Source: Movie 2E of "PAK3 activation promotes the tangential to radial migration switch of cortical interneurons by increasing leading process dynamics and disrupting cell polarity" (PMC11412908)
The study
The authors express kinase-active or kinase-dead forms of PAK3 in mouse embryonic interneurons from the medial ganglionic eminence (MGE) and examine their shape, internal organisation and migration in co-cultures, brain slices and embryos.

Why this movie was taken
It is the control recording for the myosin experiments. The MGE explant comes from an E13.5 embryo with GFP inserted in the gene for non-muscle myosin 2B, so GFP reports where this motor protein is. It was electroporated with mRFP alone (no PAK3 mutant) and cultured on unlabelled wild-type dissociated cortical cells. One greyscale panel, apparently the GFP channel; brighter means more myosin 2B-GFP. Spinning-disk microscopy, one frame per minute, 90 frames; the printed clock (hours:minutes) runs from 00:00 to 01:29. No scale bar is given. Other bright objects in the field are not identified.

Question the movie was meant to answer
Where is myosin 2B in a control migrating interneuron, and does its distribution change as the cell moves?

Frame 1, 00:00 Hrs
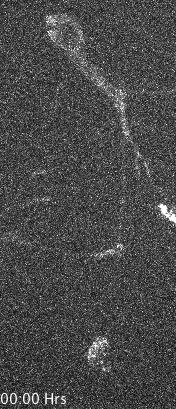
This cell is probably a young MGE interneuron crawling over unlabelled cortical cells, and its GFP-tagged myosin 2B shows where one of its contractile motors is located. Such neurons are known to move in jumps. A leading process extends and branches to explore; the centrosome and Golgi advance into a swelling ahead of the nucleus; then actomyosin contraction, often strongest at the cell rear, helps drive the nucleus forward. PAK3, a kinase regulated by Rac and Cdc42, can influence this cytoskeleton. With no PAK3 mutant here, the recording sets the baseline: does myosin 2B shift as a normal cell moves?

At the start, the soma sits at one end of a long process that narrows and splits into two fine branches, so the cell is polarised and probably headed that way, though one frame cannot prove direction. Myosin 2B surrounds a darker centre, presumably the nucleus excluding it, and looks somewhat stronger at the soma margin opposite the process. It also fills the process, with a modest enrichment at a bend well ahead of the soma. That could be a swelling, a branch point or simply thicker cytoplasm. The motor is thus spread through the cell rather than gathered in one strong rear cap, which suggests a pause between nuclear jumps. GFP level reports abundance, not contractile activity.

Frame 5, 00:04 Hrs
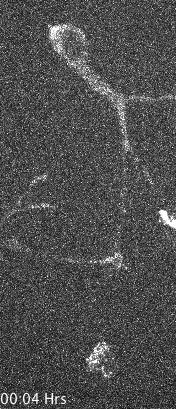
Myosin 2B is gathering at the rear of the soma, where it could help push the nucleus forward. The rear margin is only modestly enriched for two minutes, carries a compact bright cap at 00:03, and by 00:04 has a weaker patch extending along one flank. Rapid recruitment into cortical actomyosin is a plausible cause, though a focus shift may exaggerate the peak. The soma has edged only slightly toward the bend beyond the general drift of the field, so the cap could be preparing a nuclear jump or be a brief pulse.

A thin side neurite, barely visible at the start, now carries distinct myosin 2B and meets the process at its bend; it may be a branch of this cell or a neighbour's neurite. Of the two fine leading branches, one points toward an unidentified bright object and the other runs on as a faint thread to a distant forked structure. One arm of that fork continues toward another cell in the field, so it is probably a neighbour's neurite that this neuron's leading tip has reached. The thread's intermittent visibility probably reflects focus and weak signal, not repeated growth and retraction.

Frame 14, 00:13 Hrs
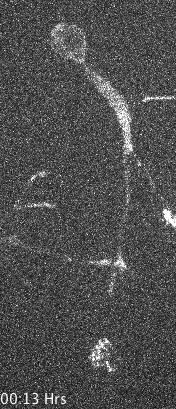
Myosin 2B shifts from the rear of the soma into the leading process, while the nucleus stays put. The rear cap fluctuates, peaks again around 00:08, then fades to a thin rim by 00:13 with almost no net advance of the soma. This favours the earlier alternative of a pulse without a completed jump. Meanwhile the process thickens and brightens through and beyond the bend, and a narrow, dim neck separates it from the rounder soma. This is probably the swelling forming ahead of the nucleus, which in these neurons typically receives the centrosome and Golgi. Thicker cytoplasm could explain part of the brighter signal.

The side neurite loses its visible link at the bend by 00:12, and its free end shifts away from the cell by 00:13. It may be a neighbour's neurite that let go, a severed branch, or a branch whose thin base carries too little myosin to see. Both leading branches remain: one still reaches toward the bright object, and the other connects more clearly to the neighbour's neurite at its tip, where a short extension has started to grow past the contact. The neuron therefore still keeps two possible paths.

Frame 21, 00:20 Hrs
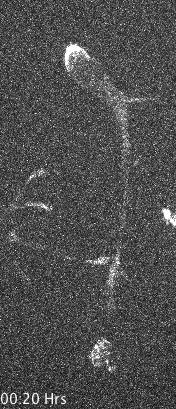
The neuron now makes the nuclear jump that the earlier pulse did not complete. Until 00:16 the soma stays round behind its neck, with only a thin myosin 2B rim. By 00:18 a cap lines the rear while the soma has barely moved; over the next two minutes the cap intensifies into a thick crescent and the soma advances about half its length, elongating as the neck widens and merges with the swelling. Recruitment before movement fits actomyosin contraction squeezing the nucleus forward from behind, though this movie shows where the motor is, not the force it exerts.

Myosin 2B dims in the swelling as the cap grows, suggesting redistribution toward the rear, although cytoplasmic rearrangement or focus could contribute.

The neuron also appears to choose between its two leading branches. The one that reached toward the bright object shortens from about 00:14 and is a short stump by 00:17, while the other brightens and its tip grows about a soma length past the neighbour's neurite by 00:20. Withdrawing one branch as the other extends is how these neurons are known to steer. The side neurite is linked to the bend again by a thin thread at 00:20, so it may be a briefly invisible branch, or a neighbour touching again.

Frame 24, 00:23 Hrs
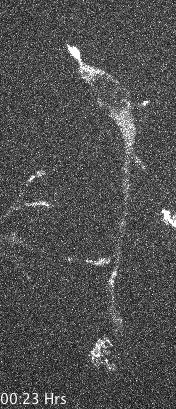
The neuron carries its nuclear jump on and its rear collapses into a tail. Between 00:20 and 00:22 the myosin 2B crescent gathers into a spiky cone and then a dense knob, while the dark oval, presumably the nucleus, advances toward the bend. By 00:23 a narrow stalk joins the knob to the soma, and only moderate myosin 2B remains directly behind the nucleus. Actomyosin contraction probably squeezes the rear around a still-attached trailing point; the tapered tips fit retraction fibres. Part of the knob's brightness may simply be cytoplasm packed into a small volume.

Ahead of the nucleus, the swelling widens and brightens again while the rear stays intense, so a simple transfer of myosin from swelling to rear does not explain both.

The side neurite at the bend shortens to a bright bead, through retraction or loss of signal along its length. The stump of the withdrawn leading branch is still visible beside the swelling. The surviving distal tip extends a little and broadens, probably as a growth cone, so exploration continues during the jump.

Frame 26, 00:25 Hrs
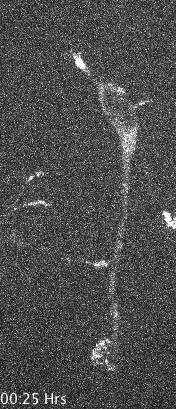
The nucleus keeps advancing while its trailing end lags behind. The soma's rear moves forward faster than the trailing knob, and the stalk between them stretches into a fine, dim thread. The knob stays very rich in myosin 2B and also creeps forward, which suggests that its attachment is yielding while the tail is pulled or contracts.

Directly behind the nucleus, myosin 2B thins to a patchy band at the rear margin and a faint rim along one flank. The motor's strongest accumulation is therefore now in the tail, where it probably serves retraction more than direct pushing on the nucleus. Ahead, myosin 2B still fills the tapering swelling, leaving room for forward pulling through the cytoskeleton as well.

The side neurite, a bead at 00:23, is again a thread touching the soma's flank, so its apparent shortening was brief. The stump of the withdrawn leading branch disappears beside the swelling by 00:24, through further withdrawal or loss of focus.

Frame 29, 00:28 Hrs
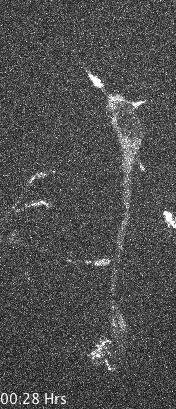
The trailing tail now retracts faster than the soma advances. The knob covers roughly twice the distance of the soma's rear and the stalk between them shortens, reversing the stretching seen before. Its rear attachment has probably given way, letting tension and local actomyosin contraction reel it in. The knob keeps its strong myosin 2B and trails only a fine thread, probably a retraction fibre.

The nucleus still creeps forward, more slowly than during the jump. Directly behind it, myosin 2B rebuilds from a patchy band into a compact patch by 00:28, so its shift into the tail was not lasting. The side neurite's base stays nearly fixed as the soma slides past, and now forms a bright, myosin-rich wedge at its rear corner, possibly a second anchor.

Beyond the swelling, the short branch reappears at 00:26, so its absence did not mean permanent loss. The distal process widens into a small loop, probably growth-cone remodelling or new branching.

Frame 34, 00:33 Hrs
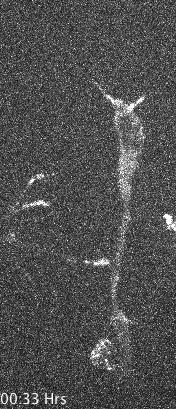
The neuron reabsorbs its trailing tail and then begins to rebuild the swelling ahead of the nucleus. The myosin-rich knob closes on the soma at 00:29 and fuses with its rear by 00:30, producing a dense cap. The cap thins over the next two to three minutes with only a small nuclear advance, so it was probably delivered largely with the tail, rather than recruited to power another jump. Its dispersal could reflect filament disassembly or spreading of the motor through the cortex.

Two tapered, myosin-rich spikes remain at the rear corners: the thinning remnant of the tail and the side neurite, whose tip stays nearly fixed. They probably still hold the substrate while the soma is drawn forward between them.

Ahead of the dark nucleus, the myosin-filled swelling lengthens and thickens down the leading process, which may prepare the next jump. The distal loop opens into a broader, faint expansion with short side projections by 00:33, consistent with a spreading growth cone.

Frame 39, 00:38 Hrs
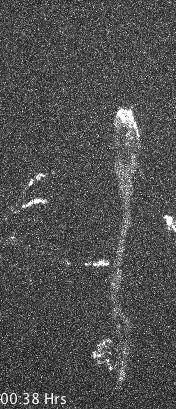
The neuron abruptly loads myosin 2B behind the nucleus, probably priming or starting a second nuclear movement, as its two rear spikes lose their signal. Until 00:37 the soma only creeps forward with a modest rear rim, while the tail remnant shortens steadily from 00:34. The side neurite persists as a short, bright spike, although its link to the soma is faint for a few minutes. Within the next minute both spikes drop from view and a dense cap fills the rear, extending down the flank on the side neurite's side.

The spikes may have emptied into this cap while their membrane stayed attached as thin retraction fibres, or they may have let go; their disappearance in a single frame cannot separate the two. The cap's extent and flank rim suggest recruitment to the cortex as well. Neighbouring neurites keep their brightness in this frame, so a focus change of the whole field is unlikely. The rear margin has scarcely moved, yet the soma has narrowed and its bulging flank has drawn in, as expected if contraction is starting to squeeze the nucleus toward the swelling.

Distally, the broad growth cone has narrowed into a slender process whose tip reaches further, so exploration appears to be consolidating into outgrowth.

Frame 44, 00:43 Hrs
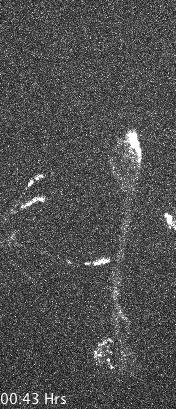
The neuron makes a short nuclear step and then stalls while its rear contracts in pulses. The dark oval, presumably the nucleus, gains about a third of a soma length by 00:40, into what had been swelling, and then holds its place, so this second advance is far smaller than the first jump.

The rear cap and the two myosin-rich spikes alternate. At 00:39 the rear is drawn in under a dense cap on one flank and no spikes show; at 00:40 to 00:42 the rear lies further back and is drawn out between two spikes, with myosin 2B rebuilding at their base. At 00:43 the cap returns along one flank, the rear margin rounds forward and the spikes vanish again, while myosin 2B in the leading process falls by roughly half. Neighbouring neurites do not dim, so this is unlikely to be a focus change of the whole field, although the cell itself could lift or tilt. Cycles of rear contraction and relaxation against two lasting tethers would explain it, with the motor drawn toward the rear in each pulse.

Distally, the slender tip fades into a faint, broader expansion, so its outgrowth is not clearly consolidated.

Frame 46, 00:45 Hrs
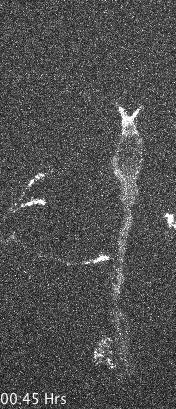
The neuron's rear springs back after the pulse at 00:43, still held by two tethers, and the nucleus gains no ground. At 00:44 two myosin-rich spikes are visible again, and by 00:45 they splay from a narrow tail behind the soma, with a concave edge between them. That shape fits a contractile cortex under tension between two adhesions. The rear margin has returned to roughly where it lay before the pulse, so the rounding forward at 00:43 was transient. The spikes lie along their earlier lines, which suggests that the attachments persisted as thin fibres and that myosin refilled them, more than two new spikes growing in a minute or two.

Myosin 2B no longer forms a dense cap down one flank. It is concentrated in the forked tail, while only a thin rim surrounds the dark nucleus. The motor is therefore placed to pull in the trailing end rather than to press closely on the nucleus.

Ahead, the neck and leading process look thicker and brighter as the swelling refills; the signal there roughly doubles while the rear cap disperses. The distal side projection fades, too faintly to call retraction.

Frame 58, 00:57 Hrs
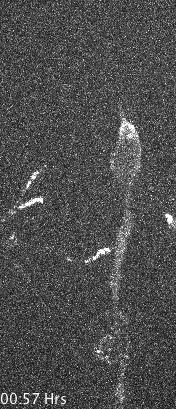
The neuron pauses its nucleus for about ten minutes while its leading process grows. The dark nuclear region gains almost no ground, and myosin-rich spikes remain at the rear through 00:55. At 00:46 the spike on the side-neurite flank is the longer one, reaching back about to where the side neurite's tip had been; from 00:50 it shortens to a stub, while the opposite spike, on the side of the old tail, persists. The cell therefore seems to give up one tether before the other. Tethers under tension could hold the soma back, although the nucleus may simply lack a forward pull.

By 00:57 the fork has given way to a rounded, moderately enriched myosin 2B cap with one faint trailing thread. Part of the tail was probably drawn into the soma, but the thread suggests that the second tether still holds, and these spikes have lost and regained their signal before.

Ahead, the neck dims and narrows while myosin 2B fills a thicker stretch further down the process. This resembles the arrangement before the first jump, with a swelling separated from the soma, and may prepare another. The distal process meanwhile lengthens steadily, with a brighter end reaching the field edge by 00:53, so its outgrowth is now better supported.

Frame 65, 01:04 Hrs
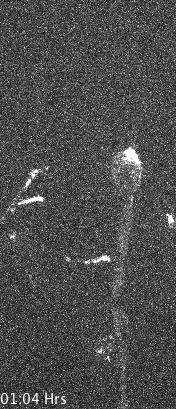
The neuron draws in its last rear tether and loads myosin 2B densely behind the nucleus, probably the start of a third nuclear movement. A single tail stretches out, myosin-rich, at 00:59, confirming that release at 00:57 was premature. It shortens by 01:00, shrinks to a point on a dense conical cap by 01:02, and has gone by 01:04, when the motor sits in a compact cap that favours one flank.

The soma's rear creeps at first, then advances quickly from 01:02, covering nearly half a soma length overall. The front of the soma gains much less, so the cell body shortens and rounds. This looks more like the rear cortex closing on the nucleus than a completed jump. The retracting tail probably supplies some of the myosin, with local recruitment adding more.

The swelling still holds myosin 2B until 01:03 and dims by 01:04, after the cap has built up, so simple transfer from swelling to rear is again poorly supported. The distal process also fades, possibly through focus.

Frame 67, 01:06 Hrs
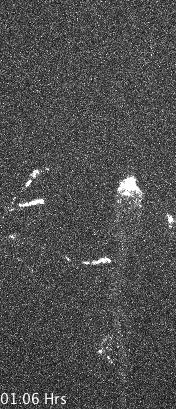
The neuron is now making its third nuclear jump, with myosin 2B massed behind the nucleus. The soma's rear advances by more than half a soma length in two minutes, and faster in the second minute than in the first. The motor first spreads from its favoured flank across the rear, then thickens by 01:06 into a dense cap with short arms along both flanks. The narrow neck of 01:04 widens between faint rims, as expected if the nucleus is entering it, although its front edge is too dim to trace.

This order, with the cap present before the fast advance and strengthening during it, repeats the first jump and fits actomyosin contraction pushing from behind. Compaction of the rear cytoplasm probably adds to the brightness. No tail is visible this time, so losing the last tether may have allowed the quick release.

The swelling and leading process dim further, consistent with some myosin moving rearward, but dilution by the arriving nucleus or a focus shift could do the same.

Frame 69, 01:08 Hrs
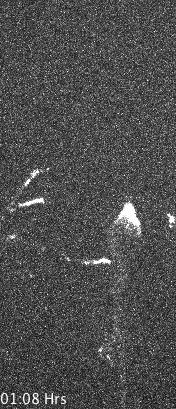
The neuron carries on its third nuclear jump, but the rear is already slowing: it covers about twice as much ground in the first minute as in the second, while neighbouring bright structures stay put, so this is not field drift. Myosin 2B remains massed behind the nucleus. Its broad cap narrows into a pointed cone by 01:07, and by 01:08 the cone's front edge is hollowed, with a thick arm along one flank and a shorter one on the other, as if cupping the nucleus.

Contraction of this rear cortex probably squeezes the nucleus forward and gathers trailing cytoplasm into the point. A similar cone preceded the tail knob in the first jump, so a new trailing attachment may be forming, but no thread is visible yet. The slowing could reflect such drag or resistance ahead of the nucleus.

The leading process stays dim, with no clear rebuilding of the myosin-rich swelling. The nucleus's front edge remains too faint to say whether it slows too.

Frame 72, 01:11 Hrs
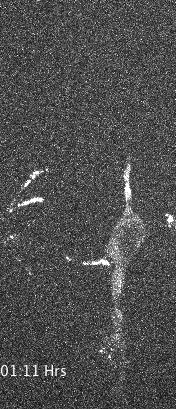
The neuron stops its third nuclear jump and empties the myosin-rich rear cap into a tail that extends backward. The cone becomes a thick stub by 01:09, then lengthens and thins until 01:11, its tip moving back by nearly a soma length while the soma stays in place or slips back slightly. So the tail is not simply being stretched between a fixed anchor and an advancing nucleus. Rear contraction may squeeze cytoplasm and motor backward, perhaps into a retraction fibre that was there but too faint to see; active protrusion is also possible.

Myosin 2B falls to a faint rim around the dark nucleus, and a dim neck sets off the tail, leaving little motor placed to push. Ahead, it refills the swelling and leading process from 01:09, probably resetting the cell for a pause, though focus may contribute.

The rounded nuclear region now bulges to one side, with the refilled process running beside it rather than straight ahead. The nucleus is therefore poorly aligned with the neck, which may be one reason why it stalls.

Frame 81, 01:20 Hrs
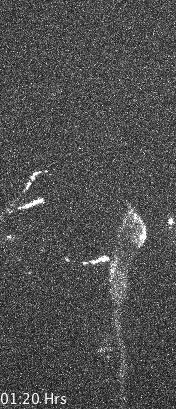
The neuron pauses its nucleus, then draws in the tail and reloads myosin 2B around the soma's rear, perhaps priming another jump. Until 01:18 the rounded nuclear region hardly advances; it sits beside the base of the process, ringed by a faint myosin rim, while a strand of cytoplasm runs past it from swelling to tail. The tail stays myosin-rich behind a dim neck, briefly thickens into a compact rod around 01:12 to 01:14, then thins; by 01:18 its tip has moved toward the soma. Backward growth was therefore temporary, and contraction along the tail probably reels it in.

By 01:20 only a short point is left of the tail, and myosin 2B forms a crescent from it down one flank, on the side where the nucleus bulges. The tail could supply much of it, with cortical recruitment adding more, though a focus shift may sharpen the change. The nucleus has not advanced, so no new jump is established.

Ahead, the swelling becomes a thicker, separate bulge from 01:16 and narrows sharply into the long leading process. A compact myosin spot appears on its flank at 01:19, near the tip of a neighbour's neurite, possibly an adhesion forming ahead of the nucleus. The dim stretch between swelling and soma at 01:20 resembles the pre-jump necks.

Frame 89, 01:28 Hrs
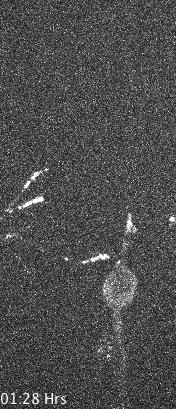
The neuron makes a fourth nuclear jump, which supports reading the crescent at 01:20 as priming. Myosin 2B becomes a dense rear cap by 01:21 as the dark nuclear region swings into line and enters the neck. By 01:23 the nucleus is moving into the former swelling, and by 01:25 it has travelled somewhat more than its own length; it then slows and rounds up by 01:28.

The cap barely follows. It stays near the old rear as a forked knob, carries a backward spike that is strongest around 01:24 and shortens by 01:27, and remains linked by a thinning stalk. Contraction there may start the movement, but the nucleus soon leaves it, so pushing from behind cannot be the whole drive. Myosin 2B also gathers ahead of the nucleus and in a nearly fixed patch on one flank until about 01:25, so forward pulling or squeezing at the neck may contribute. That patch lies beside a neighbouring bright neurite and could be an adhesion the soma slides past; in cerebellar granule neurons, adhesions form at the base of the leading process and the soma moves over them before they disassemble (PMC4289176).

Afterwards the motor forms only a weak rim around the nucleus, as in earlier pauses.

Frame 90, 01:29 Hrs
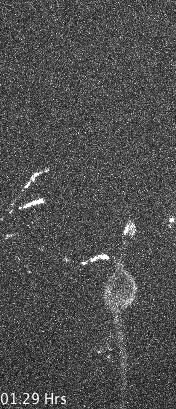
The neuron ends the recording settling after its fourth jump, while its detached-looking rear pulls itself in. The backward spike is withdrawn within this minute, and the myosin-rich knob becomes a compact, rounded body that shifts slightly toward the soma. Local contraction probably gathers the tail, as in earlier retractions. The stalk is now barely visible, so it may be very thin or out of focus; the knob has not rejoined the soma.

The soma creeps forward only slightly, its rear tapering into the stalk. Myosin 2B forms a weak rim around the darker nucleus, clearer along one flank, with no rear cap and no obvious refilled swelling ahead.

Across the movie, this control cell's myosin 2B repeatedly redistributes. It builds up behind the nucleus around jumps, gathers in retracting tails and returns to the leading process during several pauses. That timing supports a role in rear contraction, but GFP position alone cannot show where force is generated.

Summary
This presumed MGE interneuron migrates by extending a leading process and then moving its nucleus along it in steps. In these neurons myosin II is known to concentrate behind the nucleus as it moves (PMC4396449). The frames show where myosin 2B-GFP goes, not its force.

At 00:00 the motor is spread through the soma rim and process. A rear cap pulses around 00:03-00:08 without a jump, then the swelling ahead of the nucleus fills by 00:13. One of two leading branches withdraws from about 00:14 while the other grows on. A crescent forms at 00:18 and the nucleus jumps until about 00:25, leaving a myosin-rich tail knob that rejoins the soma by 00:30.

A short nuclear step, about a third of a soma length, ends by 00:40. Rear pulses at 00:38-00:39 and 00:43 recoil against two lasting tethers, and the nucleus pauses until about 01:00. The tethers disappear from view one after the other, the last by 01:04, around a third jump (about 01:02-01:08). Myosin then enters a tail and refills the process while the nucleus stalls beside it. A fourth jump (about 01:20-01:25) carries the nucleus through the neck, and by 01:29 the soma has a weak rim and a trailing knob.

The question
Myosin 2B changes place as this cell moves. During pauses it forms a weak rim around the nucleus and often fills the leading process (00:00, 00:13, 01:11). Around jumps it concentrates behind the nucleus (00:20, 01:06-01:08, 01:21), then often in the retracting tail (00:25, 01:29). The rear cap precedes fast advance most clearly at 00:18-00:20 and 01:04-01:06.

The movie answers clearly that the distribution changes, but only partly how this relates to movement. It shows one cell, with no volume marker and no measure of contraction. Neighbouring neurites do not dim during the abrupt changes at 00:38-00:43, which argues against a focus shift of the whole field, but the cell itself may tilt. Whether this pattern is typical of controls needs more cells.

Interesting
First, a rear cap does not guarantee a jump: the pulses at 00:03-00:08 and 00:43 build a cap, draw the rear in, and then relax with no lasting nuclear gain. Tethers, a withdrawn swelling or poor alignment may gate movement. I am moderately sure of the events, less of the cause. Test by imaging myosin with centrosome and adhesion markers, and cutting tethers by laser.

Second, in the fourth jump the nucleus leaves its myosin-rich rear behind (01:21-01:28), as it also does at 00:23-00:25. Forward pulling or squeezing at the neck may finish what rear contraction starts. The separation is clear; the mechanism is a guess. Test by locally inhibiting myosin at the rear or in the swelling, while tracking a nuclear marker.

Third, the tail signal grows backward at 01:09-01:11 while the soma stalls. Contraction may squeeze cytoplasm rearward into an existing thin fibre, or the tail may protrude actively. I am fairly sure of the extension, though focus could exaggerate it. Test with three-dimensional imaging of membrane, F-actin and a cytoplasmic volume marker, with and without blebbistatin.

